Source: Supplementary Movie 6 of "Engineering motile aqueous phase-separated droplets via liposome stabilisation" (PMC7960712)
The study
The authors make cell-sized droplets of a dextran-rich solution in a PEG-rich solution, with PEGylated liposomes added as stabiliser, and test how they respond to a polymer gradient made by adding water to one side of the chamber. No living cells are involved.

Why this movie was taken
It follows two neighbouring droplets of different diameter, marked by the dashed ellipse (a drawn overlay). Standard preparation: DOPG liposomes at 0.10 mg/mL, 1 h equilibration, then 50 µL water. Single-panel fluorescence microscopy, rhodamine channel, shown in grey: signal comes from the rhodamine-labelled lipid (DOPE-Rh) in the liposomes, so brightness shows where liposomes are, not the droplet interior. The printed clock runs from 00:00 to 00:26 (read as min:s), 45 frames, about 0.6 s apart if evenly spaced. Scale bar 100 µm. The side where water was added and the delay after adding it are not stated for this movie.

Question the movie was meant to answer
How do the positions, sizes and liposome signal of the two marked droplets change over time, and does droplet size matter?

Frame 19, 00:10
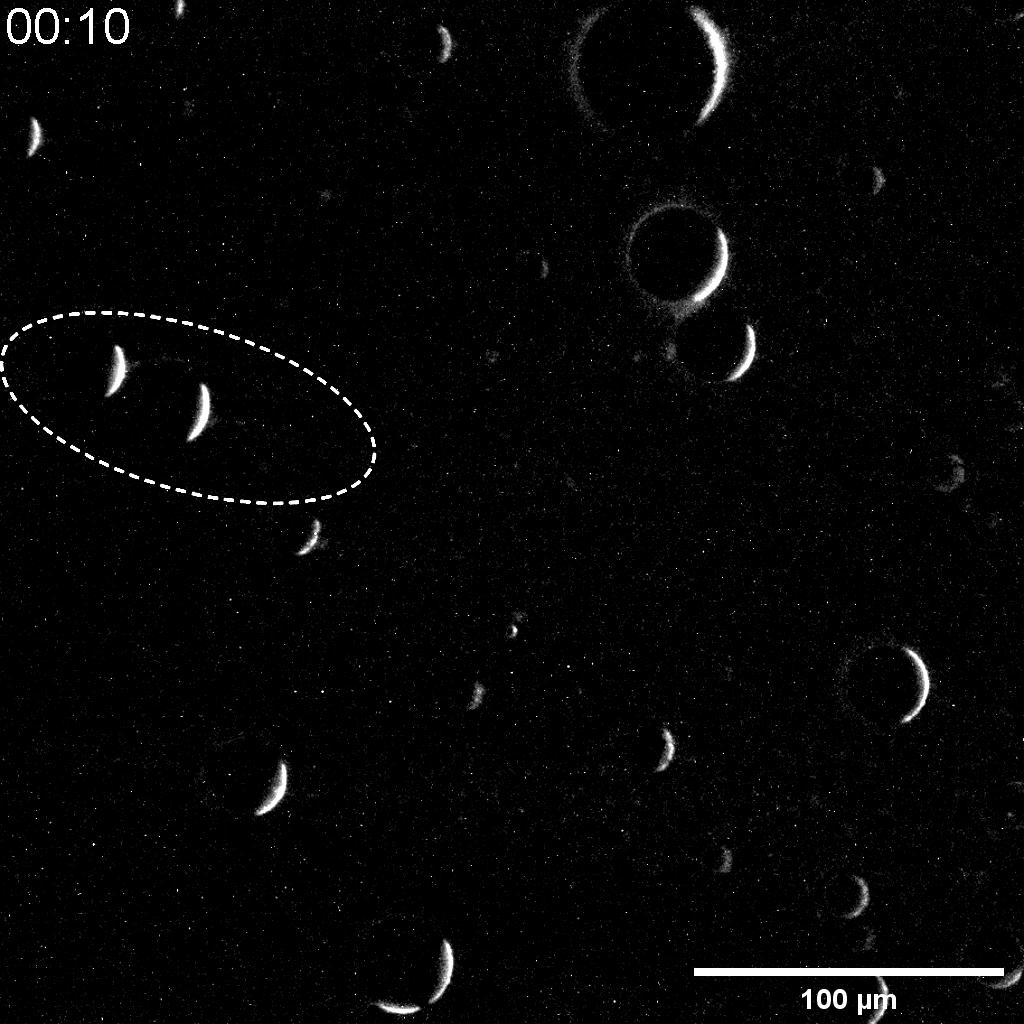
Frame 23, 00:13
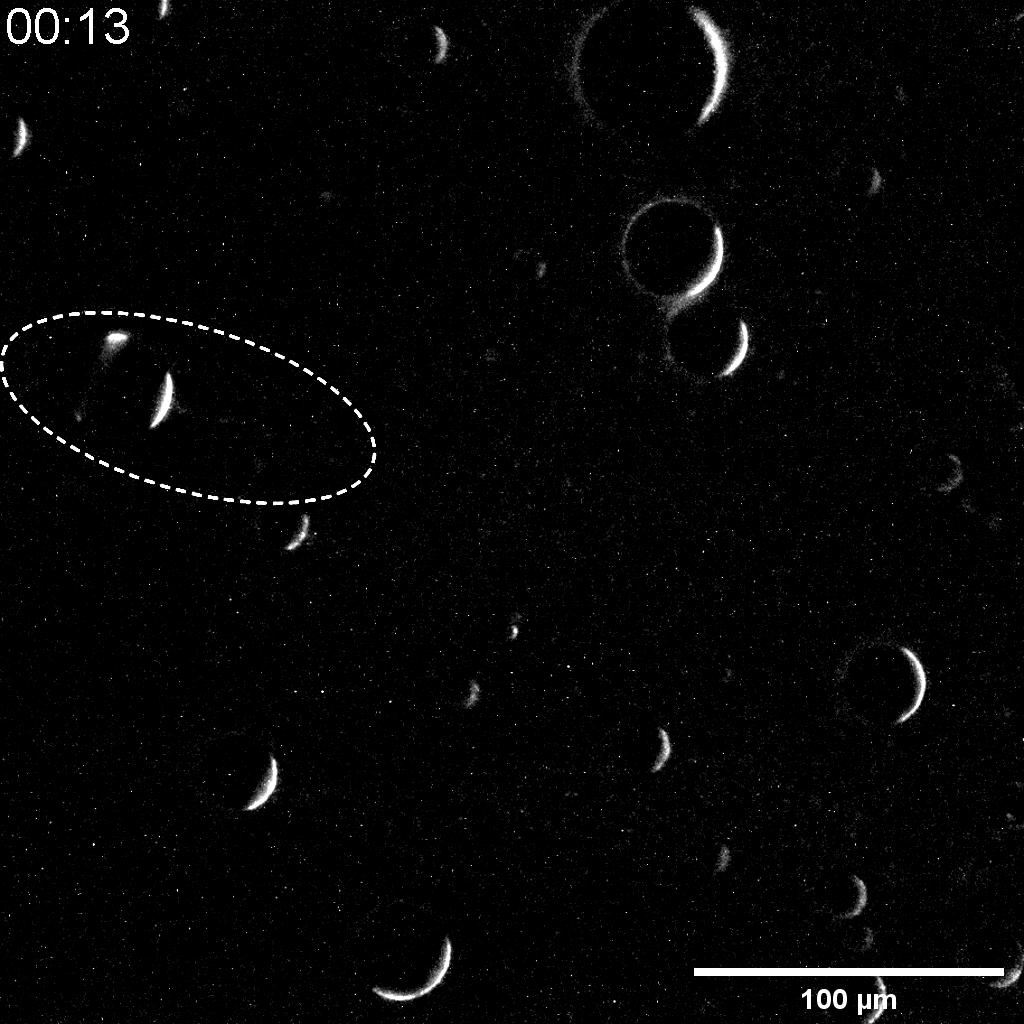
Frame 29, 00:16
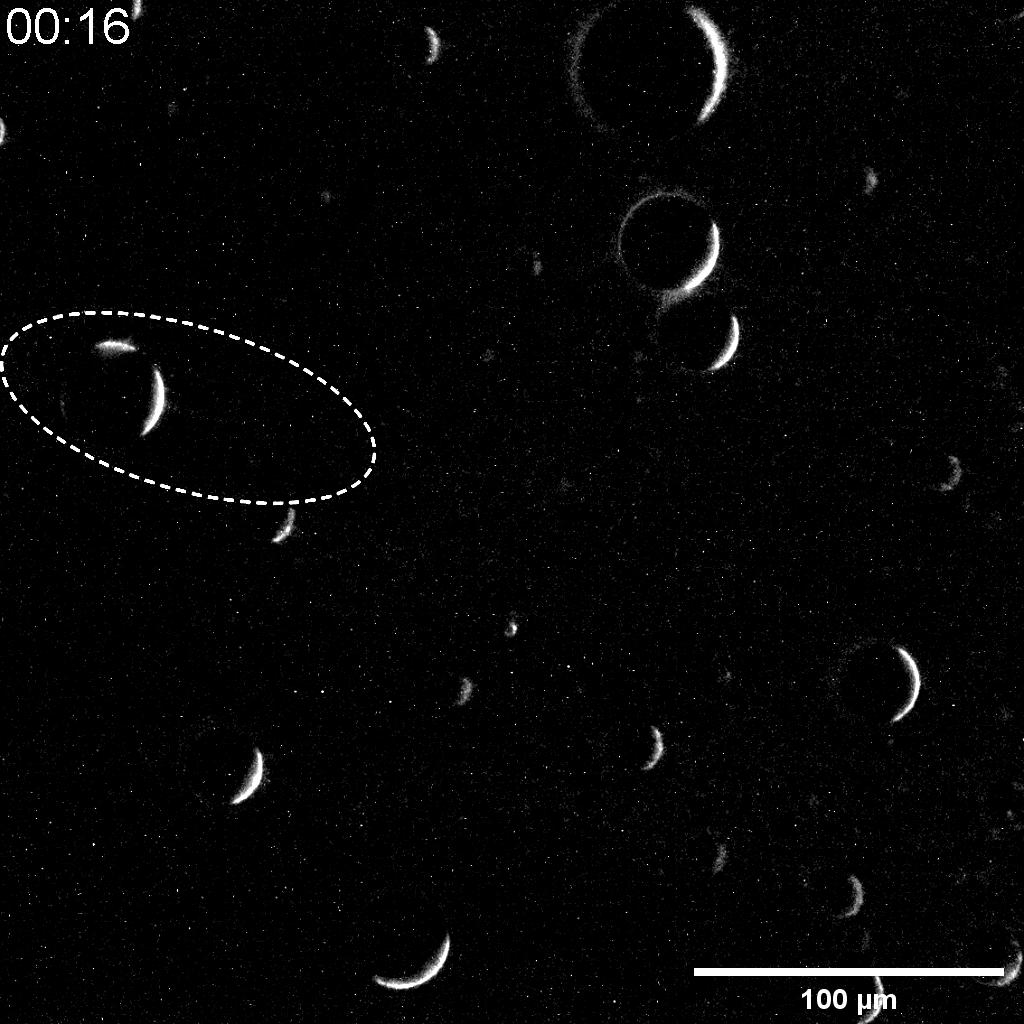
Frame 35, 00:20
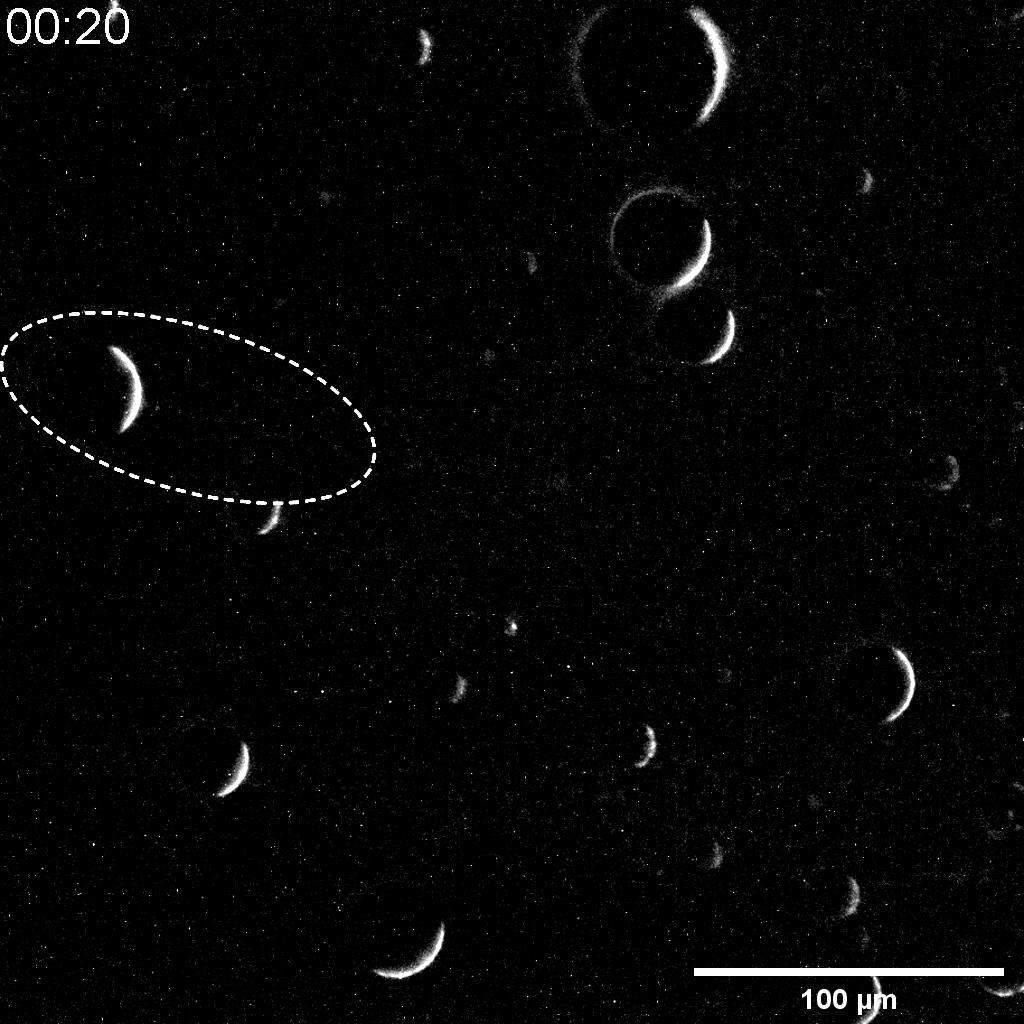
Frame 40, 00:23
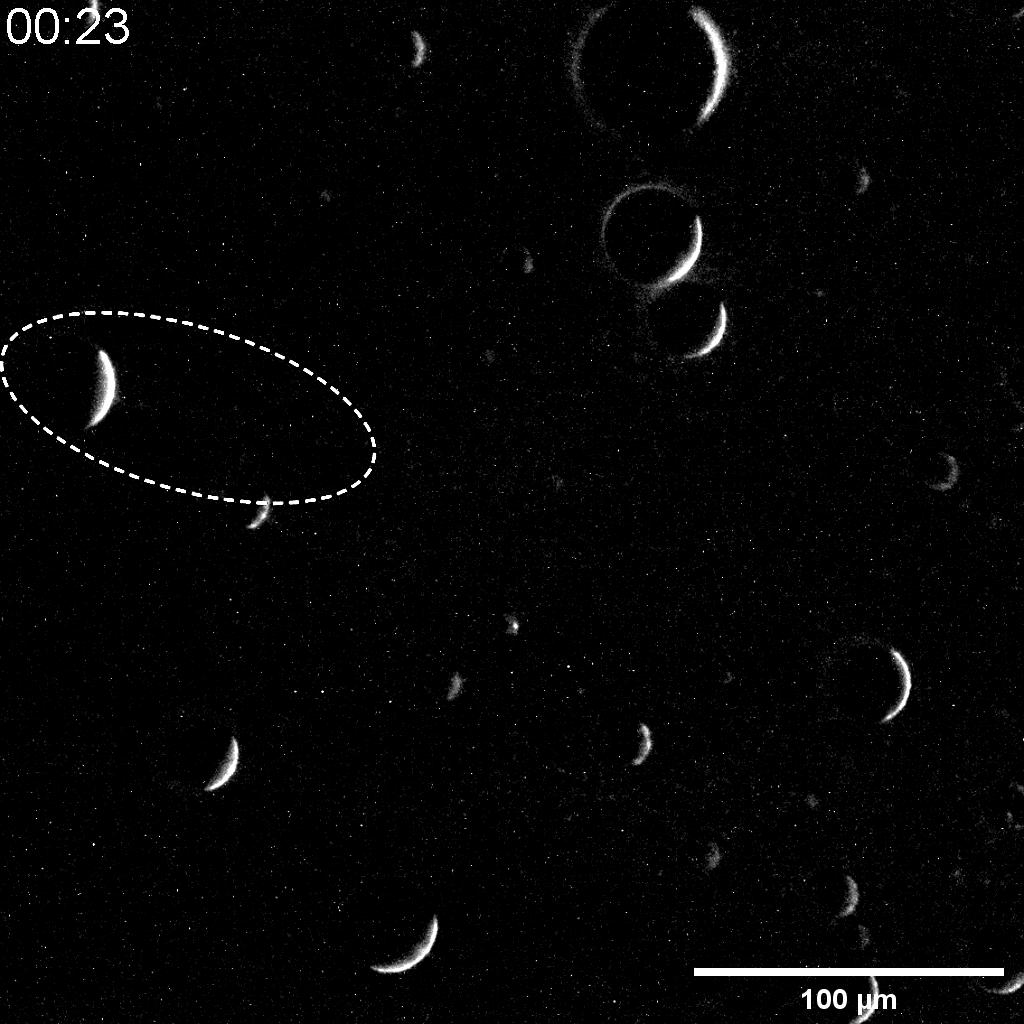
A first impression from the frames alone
The second fused droplet keeps a misdirected liposome cap for over 15 s, and its heading appears to follow that cap. Frames show: after this fusion the two DOPE-Rh patches join into one arc within a few seconds. The arc still faces well to the side of the shared rear direction at the last frame, turning and shortening only slightly. The marked merged droplet re-aligned its cap within about 6-10 s. By eye from the contact sheets, the droplet advanced mainly forward before fusion. Afterwards it moves mostly sideways, roughly opposite its own cap, while the nearest unfused droplet keeps moving mainly forward. Inference: either the liposome cap helps set the propulsion axis (liposomes alter local interfacial tension or surface mobility), or the droplet is large or in a weak gradient so realignment is slow. The first option would make the liposomes an active part of the motor with directional memory, not just a tracer of Marangoni flow.

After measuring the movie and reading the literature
Merged droplets drift sideways before resuming course
In two of two mergers in this movie that left a liposome patch on one flank, the new droplet almost stopped going forward and drifted away from the patch for several seconds, and its course then recovered before its liposome cap did; the cause is untested.

The cause of this behaviour is untested: flow was not imaged, and the one liposome-free fusion tried could not be tracked. What follows rests on two fusions in one movie.

These dextran droplets move towards added water because interfacial tension is lower where polymer is dilute. Flow along their surface sweeps labelled liposomes into a bright rear cap. The first reader noticed that a droplet at the lower edge, after fusing with a mostly unseen partner, carried a cap on its flank and moved sideways.

The observation holds. Circle fits show that before fusion the cap faced 16-18 degrees, with motion opposite to 17-27 degrees. After merging between frames 17 and 18, the centre moved about 10 µm sideways and 1 µm forward in 12 frames. Heading then returned to within about 10 degrees of the nearest neighbour's by frame 40, while the cap was still about 26 degrees off at the end. Two unfused neighbours tracked throughout never turned.

The marked merged droplet is a mirror case. Its stray patch lands on top, and it drifts down about 2.5 µm before resuming its up-left course. So two of two off-axis fusions drift away from the patch, and in both heading recovers before the cap. Two Movie 2 fusions left the cap aligned and showed no clear sideways run, at coarser timing; they do not test the effect.

The proposed cause is only partly supported. The cap does not simply point the way: heading overshoots it early in the lower droplet, although the two coincide at one stage in the marked one. The paper argues that liposomes lower tension and oppose motion, so a simple flank cap should attract the droplet, yet both move away. My preferred inference is that the bare gap between patches, at higher tension, draws surface in and pushes the droplet away. In the marked droplet the drift ends as the gap closes, near frame 33. Against this, the lower droplet keeps drifting for at least 5 s after its gap looks closed. A disturbed polymer field where the partner sat is a serious rival, because patch and partner share a side in both events. A hidden neighbour remains possible for the edge droplet.

Fig. 4e of the paper shows the marked fusion, describing two caps becoming one and an almost stationary droplet that then re-accelerates. It does not mention the lower droplet, sideways drift or order of recovery, nor did five searches. This is a modest extension of reported behaviour. Fusions filmed with flow tracers, and liposome-free fusions tracked reliably, would decide it.

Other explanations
(1) First reader's 'cap sets the propulsion axis, directional memory'. For: heading and cap are both off axis and both recover; in the marked droplet they coincide at frame 28. Against: heading recovers first in 2 of 2 and overshoots the cap in 1 of 2. On the paper's account a liposome-rich region has LOWER tension and opposes the drive, so a simple flank cap should pull the drop towards itself; 2 of 2 move away. A rigid patch that only blocks surface flow is not excluded. About 0.2.
(2) Recoil from the partner, e.g. distorted polymer field or unmixed contents where it sat. For: stray patch and partner are on the same side in 2 of 2; polymer diffusion over about 16 µm could last seconds to tens of seconds (inference); it would explain drift after gap closure. Against, weakly: Movie 2 event A, with its partner above, shows no downward recoil afterwards. About 0.3.
(3) Hidden neighbour beyond the edge or out of plane: possible for the lower droplet; the mirror case lies inside the field at fusion. About 0.1.
(4) Shape relaxation or fitting artefact: outline circular from frame 18, R stable to about 3%, drift lasts over 10 frames. May contribute in the first frames. About 0.05.
(5) Convection or stage drift: not supported, since neighbours keep their course. Large size or weak gradient alone would explain slow cap alignment but not sideways heading.

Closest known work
Nearest: PMC7960712 (source, opened): same system and, for 1 of our 2 events, the same droplet; merge, two caps to one, pause, re-acceleration, liposomes as dampener. Left as new: sideways drift away from the stray patch in 2 of 2 events, and heading recovering before the cap.
PMC9091213 (opened only as keyword passages): chemotactic Janus emulsion droplets whose internal asymmetry controls speed and direction of Marangoni motion. Same idea that an asymmetric interface changes direction; differs in being biphasic oil drops; no coalescence in what was read.
PMC6868138 (abstract only): spiral liquid-crystal droplets reorienting after a light-triggered internal change; different mechanism.
PMC13307370 (abstract only): directional motion of coacervate droplets; no post-fusion steering in the abstract.
PMC5386213 (abstract only): thermal Marangoni-driven coalescence on liquid films; no cap reorientation in the abstract.

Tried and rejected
Free circle fits to all arc pixels gave unstable radii; replaced by outer half-maximum edge fits. Liposome density along the arc not used quantitatively because caps saturate. Hough tracking of a liposome-free fusion in Movie 7 locked onto inner bright-field rings and failed, so the key control is missing. The third Movie 2 fusion (a check 'C') was mis-seeded and lost; pre-fusion fits for event A are poor (rms to 2.8 px); event B stalls for about 27 s with a 2-3 px drift without a clear sideways run. Field drift was rejected by the neighbours. 'Heading is opposite the cap' fails early in the lower droplet but holds at frame 28 in the marked one. Gap closure fails to end the drift in the lower droplet.

